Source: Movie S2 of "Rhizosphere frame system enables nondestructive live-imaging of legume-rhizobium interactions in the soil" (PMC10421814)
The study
The authors built a thin, transparent acrylic plant container (RhizoFrame) in which roots grow along a clear plate, so that roots, soil particles and fluorescently tagged rhizobia can be filmed repeatedly with a fluorescence stereomicroscope without digging the plant up.

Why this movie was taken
It is a test of the system for a reporter assay in the model legume Lotus japonicus (MG-20). The plants carry DR5::GFP-NLS: nuclear-targeted GFP (green) under an auxin-responsive element, an indirect readout of auxin accumulation. Red is Mesorhizobium loti MAFF303099, which constitutively expresses DsRed. Bacteria were put on the vermiculite 3 days before 3-day-old seedlings were transferred in. The grey image is probably the non-fluorescent view (not stated). Single panel. The legend gives 6 to 8 days after inoculation and 26 images every 4 h; these do not agree (26 images would span about 4 days), and no clock is printed, so exact times are unsure. Scale bar 500 µm.

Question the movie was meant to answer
Where and when do the green auxin-reporter signal and the red bacterial signal change in the root over time, and how do the two relate in position and timing?

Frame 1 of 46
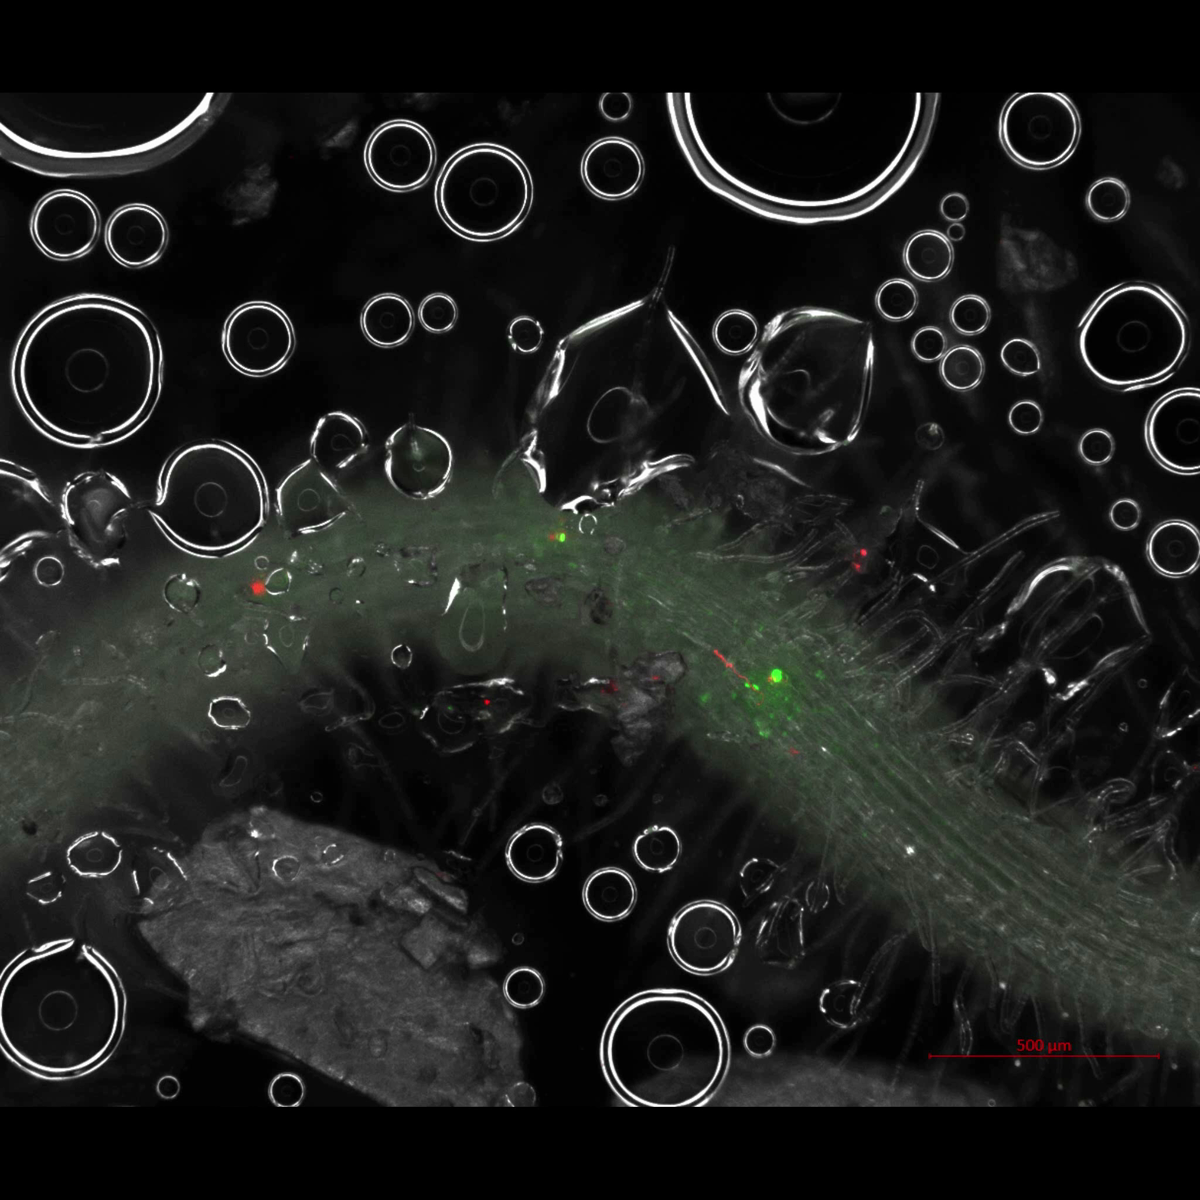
A *Lotus japonicus* root carrying the DR5::GFP-NLS reporter is growing along the plate among vermiculite, water droplets and its own root hairs, in the company of DsRed-tagged *Mesorhizobium loti*. In this symbiosis, as known from other work, Nod factors from the bacteria make root hairs curl and trap a microcolony. An infection thread then carries the dividing bacteria inward while cortical cells below divide to build a nodule; most Lotus primordia show strong cortical DR5 activity (PMC6688427). So the movie asks whether DR5 activity and bacteria appear at the same sites, and in which order.

The root has already begun responding at one place: a patch of cells about 200 µm across has switched on DR5, seen as discrete GFP spots consistent with nuclei, while the rest of the root shows only a diffuse haze, which may be largely autofluorescence. A DsRed track about 180 µm long, probably an infection thread, is bright at its outer end and thins to a faint hook inside this patch, with two GFP spots beside it. The brightest GFP spot, about 30 µm across with its glare, touches a DsRed speck of only about 10 µm, so host response there far exceeds the visible bacteria. A second, smaller site pairs a DsRed spot with a GFP spot. Other bacterial clusters, on the root and among the hairs, have no GFP partner, so bacterial presence alone does not predict auxin response. Which signal came first cannot be told from this frame.

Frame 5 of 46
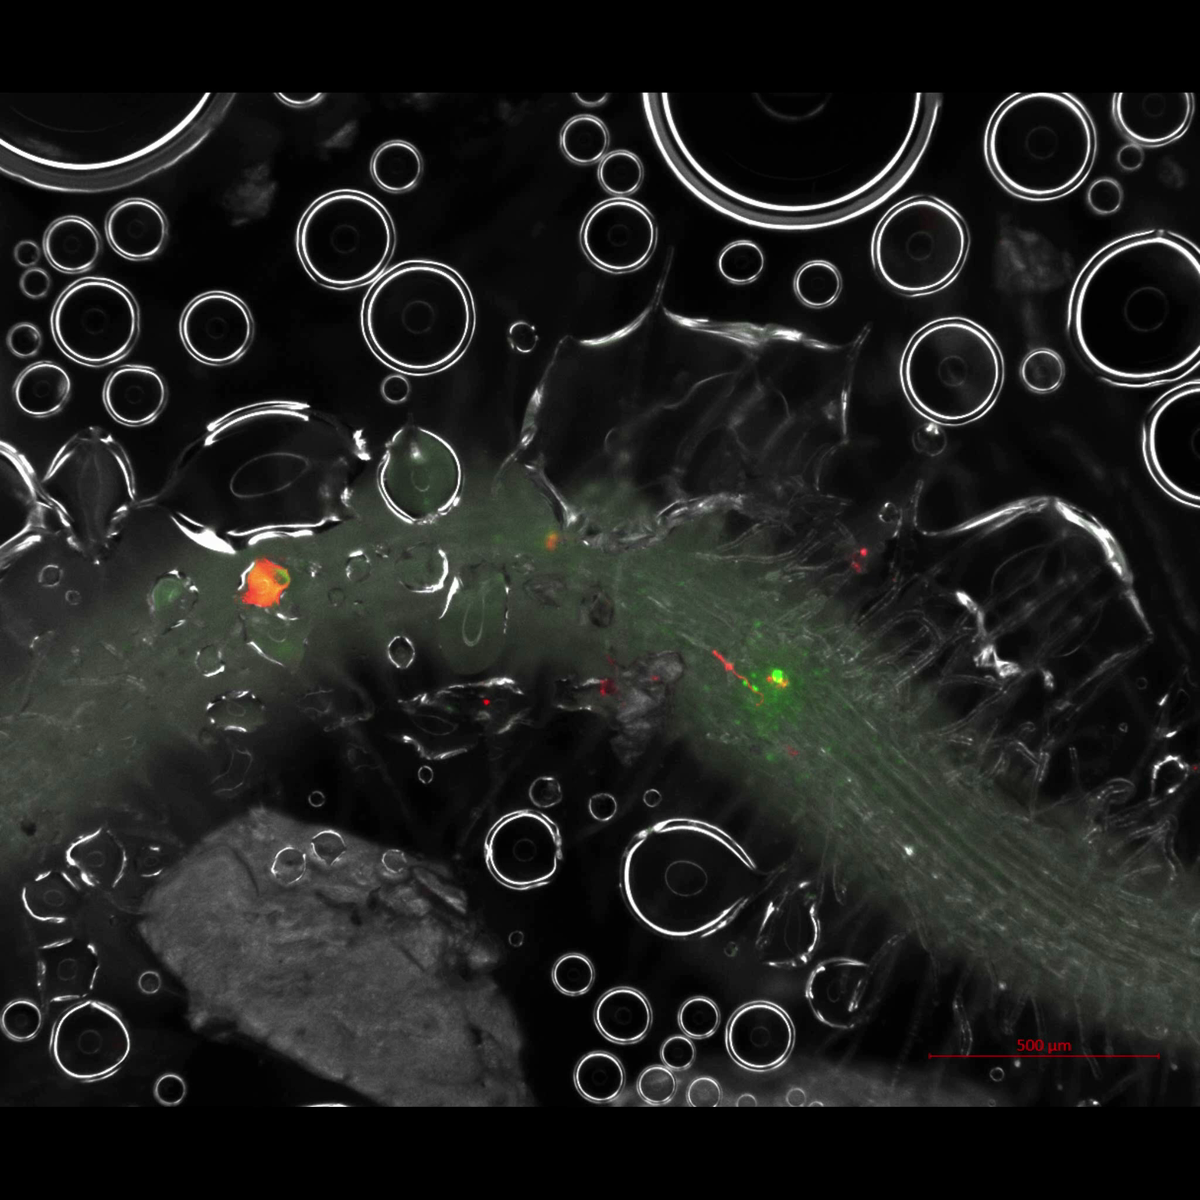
At the main infection site the bacteria are multiplying inside the root's already responding zone. DsRed around the brightest GFP spot has grown from a speck of about 10 µm to patches totalling about 400 µm², while that spot stays in place at full strength and the diffuse GFP around it has risen by about a fifth. DR5 activity was therefore present before most of this DsRed, consistent with host cells being primed ahead of bacterial arrival, though how deep the bacteria lie cannot be told. The infection thread keeps its length and brightens, as if more bacteria now fill it. Surface cells over the site have begun to move apart, by about 2% in area, which may be the first sign of tissue growing beneath; this is still small.

Farther along the root, a droplet beside an existing cluster of about 30 µm first shows a bright GFP-channel crescent, then fills to its outline with DsRed, about 95 µm across. Light that stops at the droplet's edge is more likely the cluster spread and magnified by water covering it than bacteria filling the droplet, so its true size cannot be read. The brief crescent could be a responding nucleus seen through the water, or newly made, immature DsRed.

The second paired site has lost its sharp GFP spot and now shows a mixed patch of about 25 µm, so its bacteria increase without a lasting DR5 spot.

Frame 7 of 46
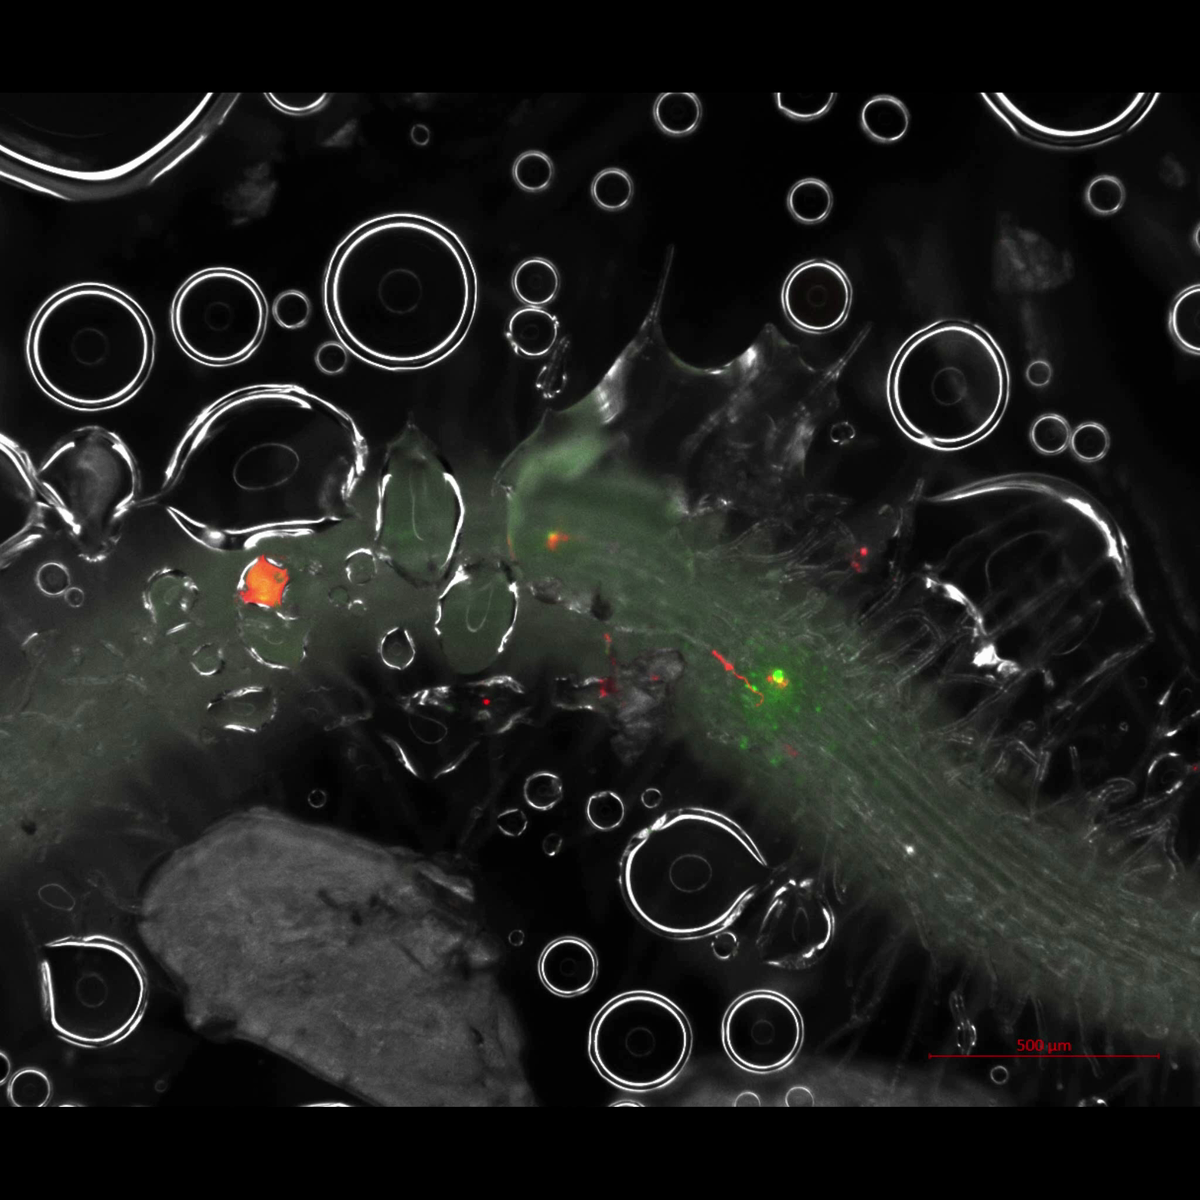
The bacteria are filling the infection thread rather than extending it: its faint inner part and hook have become about 40% brighter in DsRed since the last look, while both ends stay where they were. The two GFP spots beside the thread have not turned into DsRed; they lie next to the continuous track and are better read as responding host nuclei, one of which may belong to the infected cell.

DR5 activity persists in the host. Separate GFP spots lie beyond the thread's end with little DsRed among them, and the diffuse signal around the cluster has risen slightly again. Surface cells over the patch have moved apart by about 4% in area since the start, while cells farther along the root have not. That is what a growing primordium beneath would do, though cell division itself is not visible.

Bacteria also now form a thin, beaded track about 100 µm long from the vermiculite particle to the root, ending in a small bulb. It appeared within this and the previous interval and resembles a second infection thread, with no patch of DR5 nuclei around it. The broad glow near the second site follows a shifted water film, so it is probably not auxin response; the DsRed patch there has itself grown to about 30 µm.

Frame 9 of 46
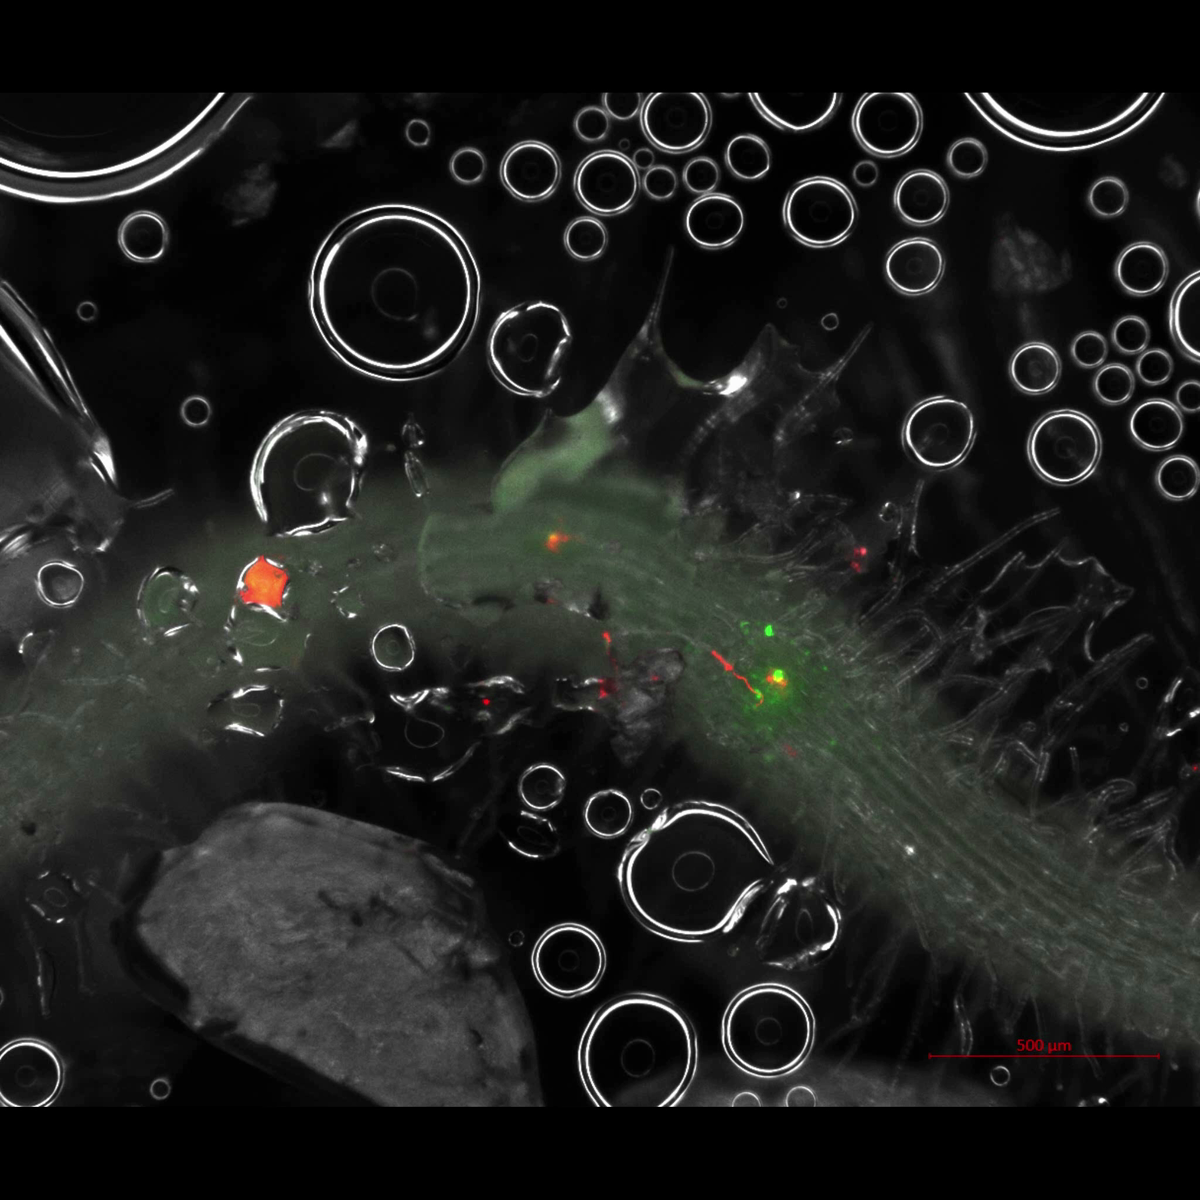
Host cells on the flank of the main site may have just switched on DR5. A sharp, bright GFP spot and a weaker neighbour now lie about 100 µm from the brightest earlier spot, where neither was evident before, and no DsRed accompanies them. Their sharpness suggests nuclei near the surface, perhaps in epidermal cells or root hairs, where auxin response can accompany early infection in other work. They are seen once so far and need to persist.

The infection thread has not lengthened, and a GFP spot still sits beside its hooked end, as a responding nucleus there would. DsRed around the brightest GFP spot has spread to about 30 µm across without displacing it. The more distant spots are less distinct, so spread of the response is not secure, but the surface cells over the patch keep moving apart, now by about 6% in area since the start.

The droplet over the third cluster is evenly filled with DsRed and has not changed size, as expected while the same water covers the same bacteria. The second site persists, slightly larger, while the glow around it retreats with its water film, which supports reading that glow as optical.

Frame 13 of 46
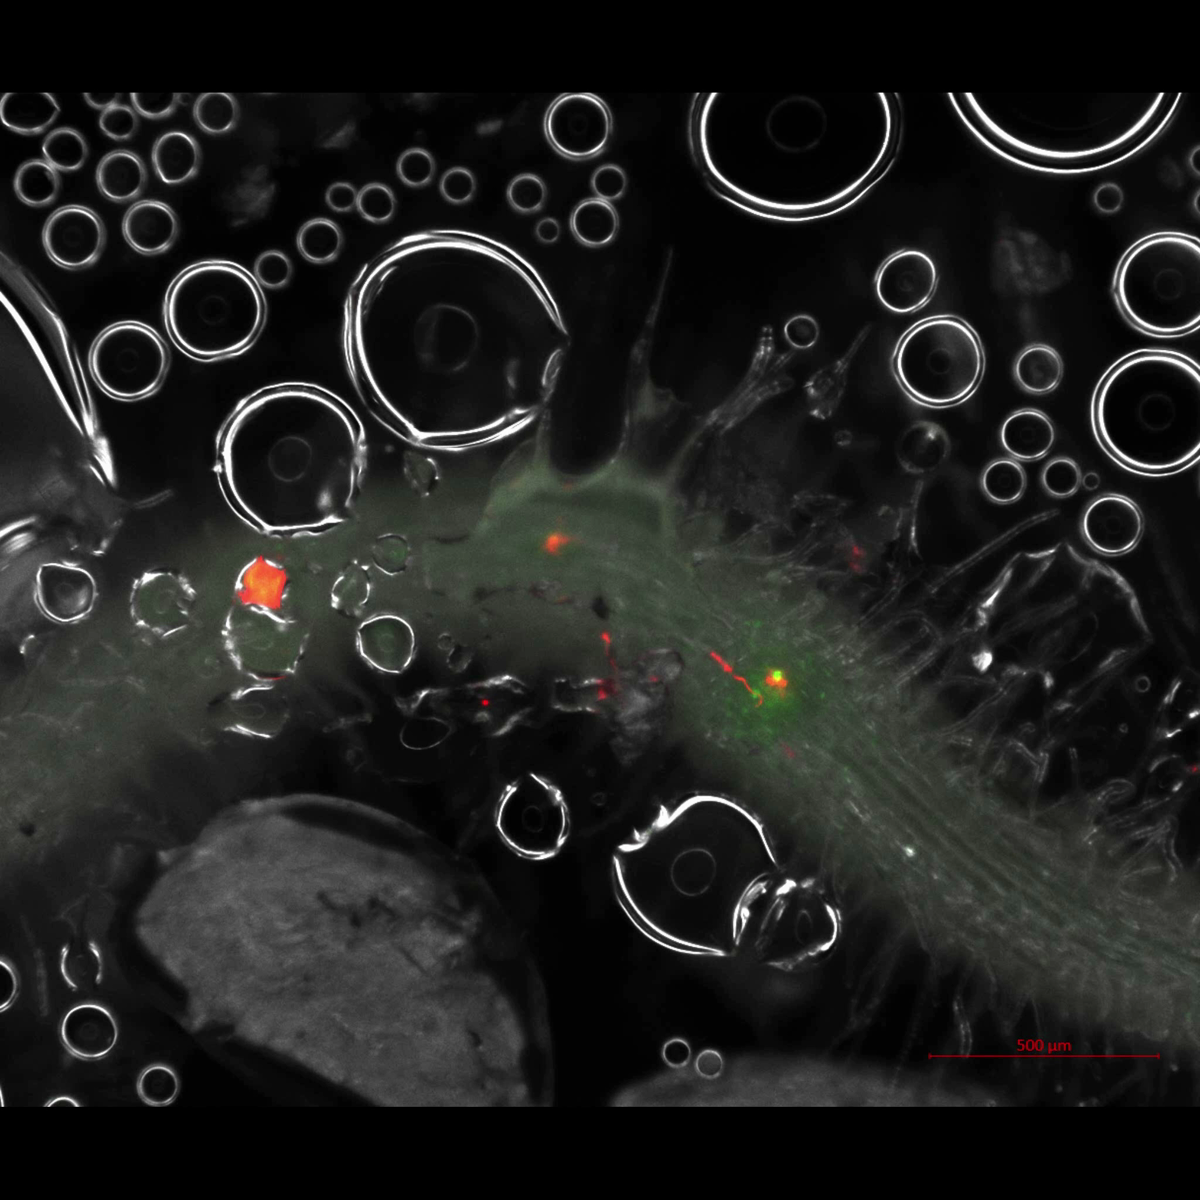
The bacteria at the main site have roughly doubled their area without the infection thread lengthening: the DsRed cluster is now about 42 µm across, against 30 µm before. They are accumulating around the brightest GFP spot, whose GFP-dominated area has shrunk while its centre stays in place. A fixed point that loses its border as DsRed closes in is best explained by one host nucleus being covered or fading; immature DsRed should instead follow new growth outward.

The two GFP spots on the flank vanished within one image and left no DsRed, so they do not count as newly recruited cells. Stable GFP normally fades slowly, so an abrupt loss suggests that their source moved, left focus or lysed, rather than auxin response simply switching off.

The diffuse GFP patch persists around these bacteria, slightly dimmer, suggesting sustained auxin response in the underlying tissue. The root surface over it has continued to expand, to about 8% in area since the start, so the tissue is growing while bacteria are still few. The second site grows slightly beneath its water film, the third cluster stays hidden by its droplet, and neither has gained a surrounding DR5 patch.

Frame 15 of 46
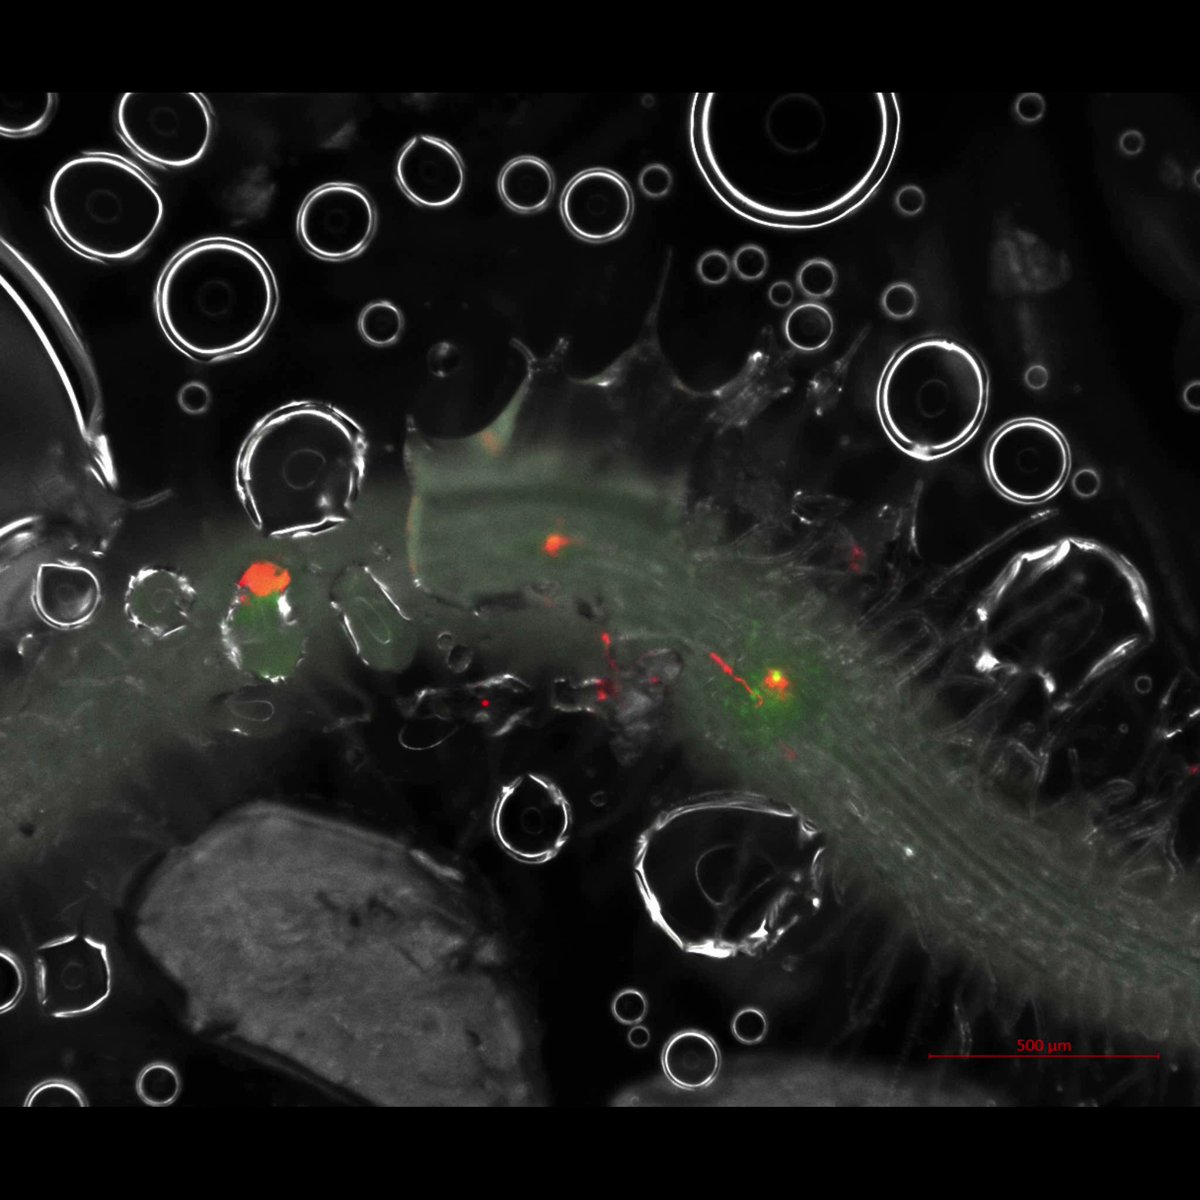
The bacteria at the main site keep multiplying inside the responding zone. The DsRed cluster has grown by about a third in area, to about 50 µm across, and now surrounds the GFP spot, which has not moved and is turning mixed as DsRed accumulates over or around it. That still fits a host nucleus at the centre of the cluster. The infection thread has not lengthened, and the diffuse DR5 patch around it persists, so host response and infection stay together here. The surface cells over this patch have now spread apart by about 10% in area since the start, with the root's flank away from the dense hairs displaced outward by about 17 µm. Nothing similar happens farther along the root, which makes early nodule swelling the likely cause.

At the third cluster, the water has rearranged: its DsRed mass looks smaller, while the droplet beside it fills with GFP-channel light and no nuclei. A nearby droplet without DsRed also glows, so this is probably root fluorescence gathered by water, and bacterial spread into the droplet is not supported.

The second site's bacteria also increase, to about 45 µm, but no DR5 patch forms there, and the orange tint at the water film's edges is probably redirected light.

